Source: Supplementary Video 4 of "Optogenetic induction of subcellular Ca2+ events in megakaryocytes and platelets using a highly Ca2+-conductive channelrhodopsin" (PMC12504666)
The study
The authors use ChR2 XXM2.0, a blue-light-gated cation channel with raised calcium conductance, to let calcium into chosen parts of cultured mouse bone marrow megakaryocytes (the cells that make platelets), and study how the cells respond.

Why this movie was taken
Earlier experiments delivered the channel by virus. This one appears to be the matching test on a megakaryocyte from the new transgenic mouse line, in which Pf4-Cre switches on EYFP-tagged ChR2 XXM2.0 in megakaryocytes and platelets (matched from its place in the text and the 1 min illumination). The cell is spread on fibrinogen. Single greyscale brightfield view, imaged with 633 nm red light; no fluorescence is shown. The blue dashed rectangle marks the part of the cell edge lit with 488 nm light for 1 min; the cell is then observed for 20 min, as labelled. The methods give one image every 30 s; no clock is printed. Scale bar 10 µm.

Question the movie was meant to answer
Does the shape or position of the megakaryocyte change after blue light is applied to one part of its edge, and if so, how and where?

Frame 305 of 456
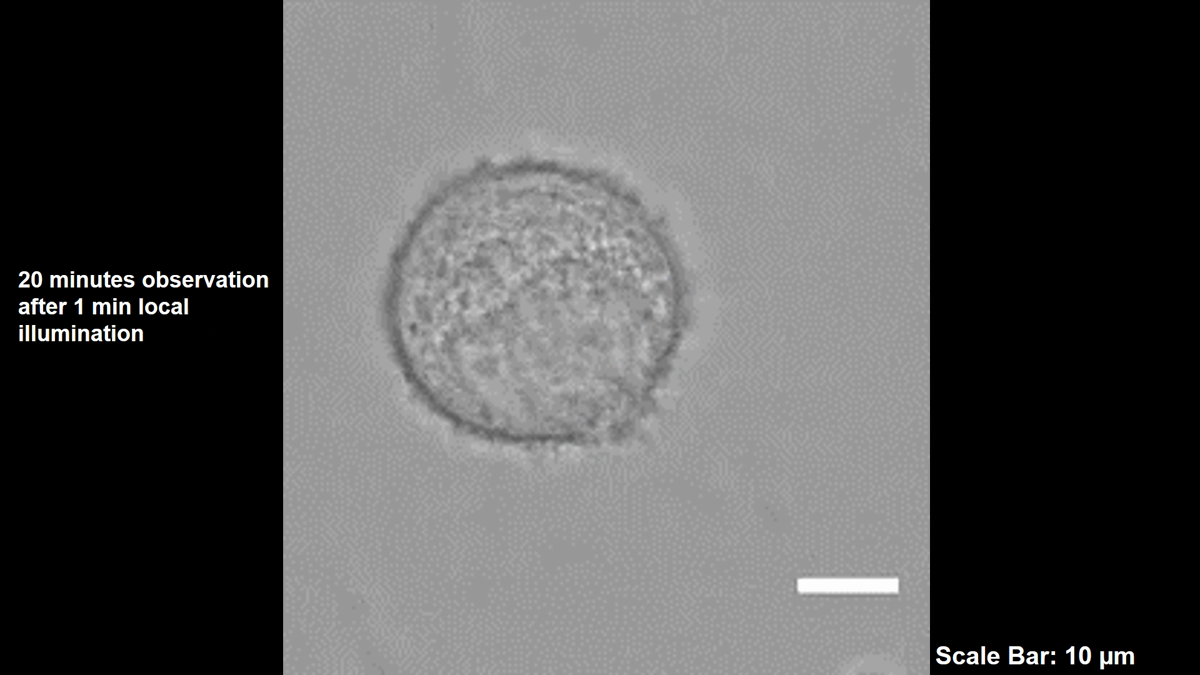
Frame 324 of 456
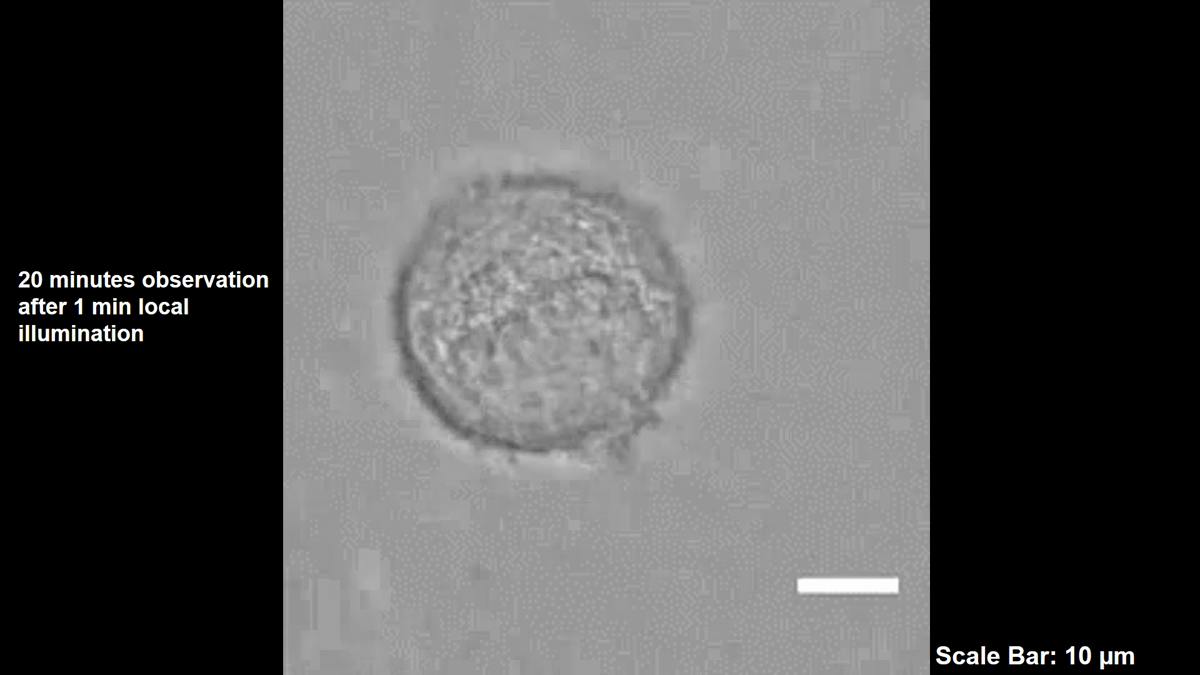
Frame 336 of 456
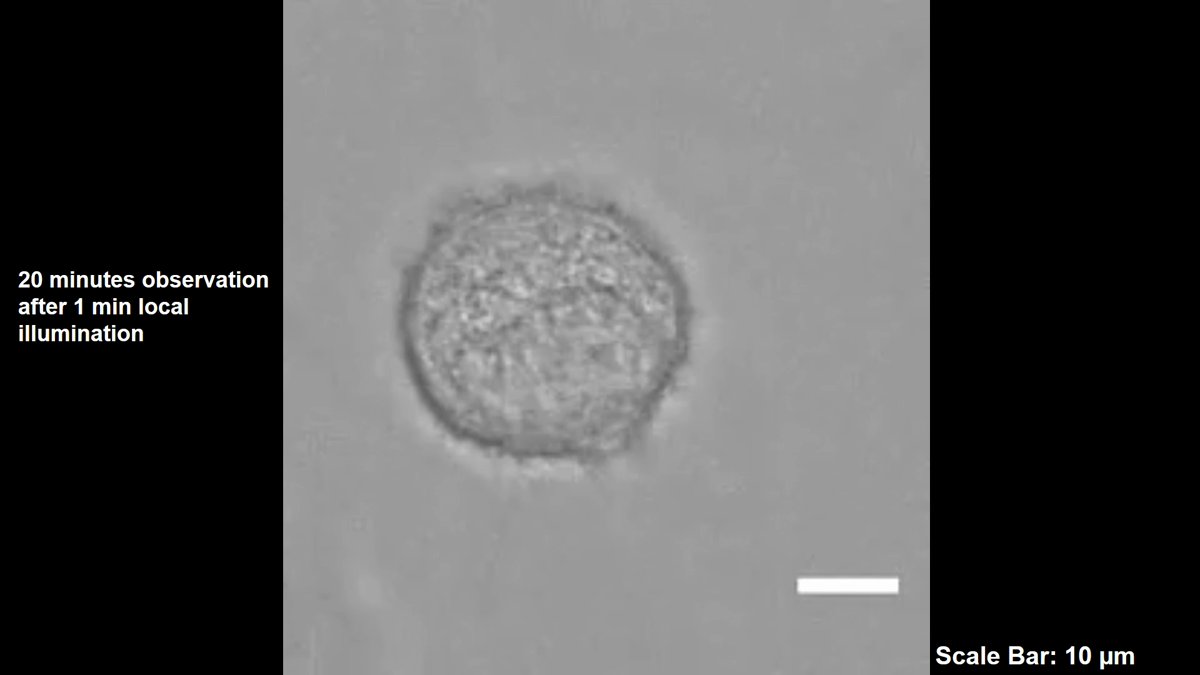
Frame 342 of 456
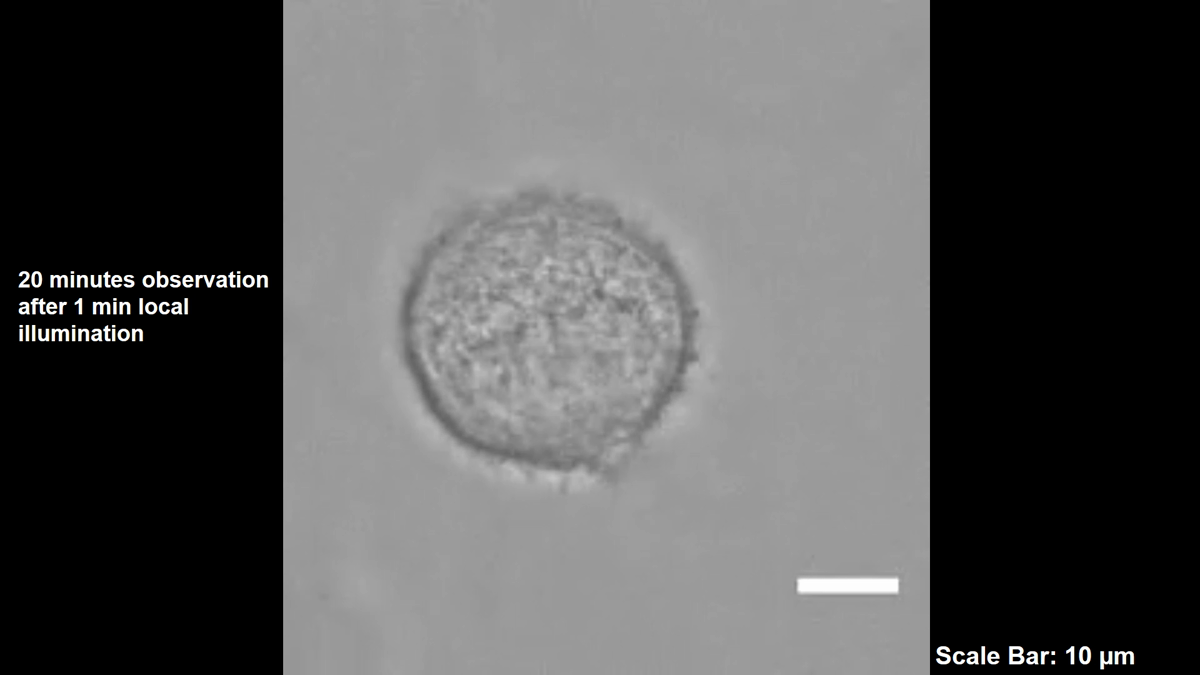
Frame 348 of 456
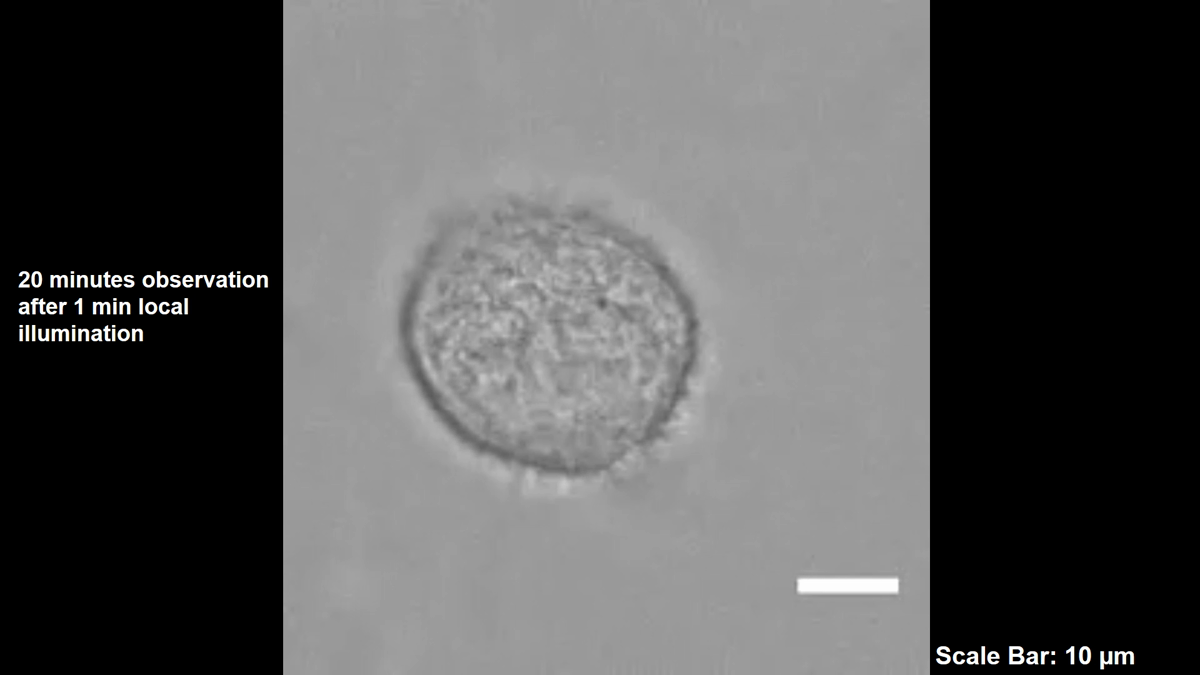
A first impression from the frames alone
Half-diameter displacement, with no slowing clearly tied to the end of the light pulse. Frames: the cell centre moves about 14 µm on one heading. It is slow at first, seems fastest around frames 360-396, and is still moving at the last new image. Established: calcium is normally pumped out within seconds to minutes once entry stops. Inference: if the light caused this, a 1 min input was converted into a polarity lasting up to 20 min, for example through a rear-contraction/front-weakening loop, store-operated entry or autocrine ADP, and not by continuing influx. The path lies about 40° off the lit edge's outward direction, so the light may have triggered or biased movement without setting its exact direction. There is no pre-light baseline, unlit control or fixed landmark, so spontaneous motility and drift remain possible.

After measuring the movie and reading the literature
Megakaryocyte keeps crawling after brief light pulse
One mouse megakaryocyte crawled about half its own diameter in the 20 minutes after a one-minute blue-light pulse on one side, roughly towards that side; the authors already show this, and why the movement outlasts the pulse has not been tested.

Untested first: calcium after the pulse, movement before the pulse, sham light and a fixed landmark. None is in the deposited movies, so this report can describe the movement but not prove its cause.

The megakaryocyte does travel. Outlines on 19 post-light images give a net 14.5 µm on a 15.2 µm path, half of its 29 µm diameter, and it is still advancing at the last new image. The pre-light still and first post-light image differ by 0.2 µm. Speed is 0.51 µm/min at first, 0.85 in the middle and 0.65 in the last three steps. So the slow start is real, and there is probably mild late slowing. The heading is 28-38° from the lit side.

Drift alone is unlikely. At about 5.6 min the unlit side has moved 3.8 µm and the lit side 1.7 µm, and the cell has shrunk. The front then catches up and later falls behind again, so the ends never simply move together. This rear lead is one cell, and the second moving cell shows no delayed front.

Lasting movement is seen in 2 of 2 usable unblocked cells, this one and the virally transduced cell in Video 2. Neither of 2 blocked cells, one with BAPTA and one with soluble fibrinogen, travels in this way, although the masks of both are imperfect. Landmarks failed in both movies tested.

The paper supplies group controls. Read by eye, Cre-negative cells in Fig. 7f average about 3 µm and reach about 7, while channel-bearing cells average about 7 with much overlap. Viral cells in Fig. 2g head mostly, but loosely, to the lit side, so an offset of this size is ordinary. Spontaneous crawling by this cell is unlikely but not excluded.

The channel closes with time constants of 2 and 10 s in oocytes, so current through it should end long before the movement does. A self-sustaining contractile polarity is the best inference, consistent with the need for myosin, Cdc42 and integrin. Prolonged calcium elevation is a serious rival. Store-operated entry and ADP are speculation.

Fig. 7d-e already shows this cell moving to 20 min, and Fig. 2d plots a timed path for another. Figs 4, 5, 6 and 8 were not viewed. Related work on input length and rear-led starts exists in other cells (PMC8595366, PMC5863766). What is left as new is a speed profile and edge timing for one cell. The observation is real and ordinary; its mechanism is open.

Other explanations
1. Calcium stays raised for many minutes (store-operated entry, release, slow clearance). About 27%. For: movement lasts; calcium was not imaged after local light. Against: no direct evidence; closing takes seconds in oocytes.
2. Spontaneous crawling of this cell. About 12%. For: no pre-light track; some Cre-negative cells move up to about 7 µm; heading is off-axis. Against: 14.5 µm is about twice the largest control read by eye from Fig. 7f; the groups differ.
3. Stage or image drift. About 4%. For: no landmark could be followed. Against: front and rear do not keep step, the outline shrinks and the rear becomes ragged. Late uniform drift on top of real motion is not excluded.
4. Photodamage or partial detachment. About 2%. For: smaller area, changed interior texture. Against: Cre-negative cells under the same protocol move less as a group.

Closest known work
Nearest: PMC12504666 (source; opened): same cell, same displacement, outlines to 20 min. Left as new: only the speed profile and the front/rear description of one cell.
PMC8595366 (opened at passages): brief optogenetic receptor input reversed 6% of polarised neutrophil-like cells against 47% with persistent input. Same question of input length; different cell, input and starting polarity.
PMC5863766 (opened at passages): Dictyostelium starts moving by the front in attractant and by myosin-driven rear retraction in repellent. Same kind of rear-led start; different cue.
PMC7666582 (opened at passages): platelets polarise and migrate on fibrin(ogen) by integrin-actomyosin mechanics; no calcium pulse in the passages read.
PMC5206284 (not opened, abstract opening only): bistable resting and moving lamellipodial fragments.

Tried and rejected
Texture masks at several thresholds: clipped or unstable; replaced by dark-rim tracking. Background landmarks in the main movie: none usable (the numerical drift test did not run because a check stopped with an error). Debris and neighbour matching in Video 2: correlations 0.09-0.51, unusable. Masks of the BAPTA and fibrinogen-blocked cells lose parts of the outline, so kymograph and frames were used. The bright vertical line in a check, left, is the scale bar. Rear-first start as a general finding: dropped, because the second cell does not show a delayed front.

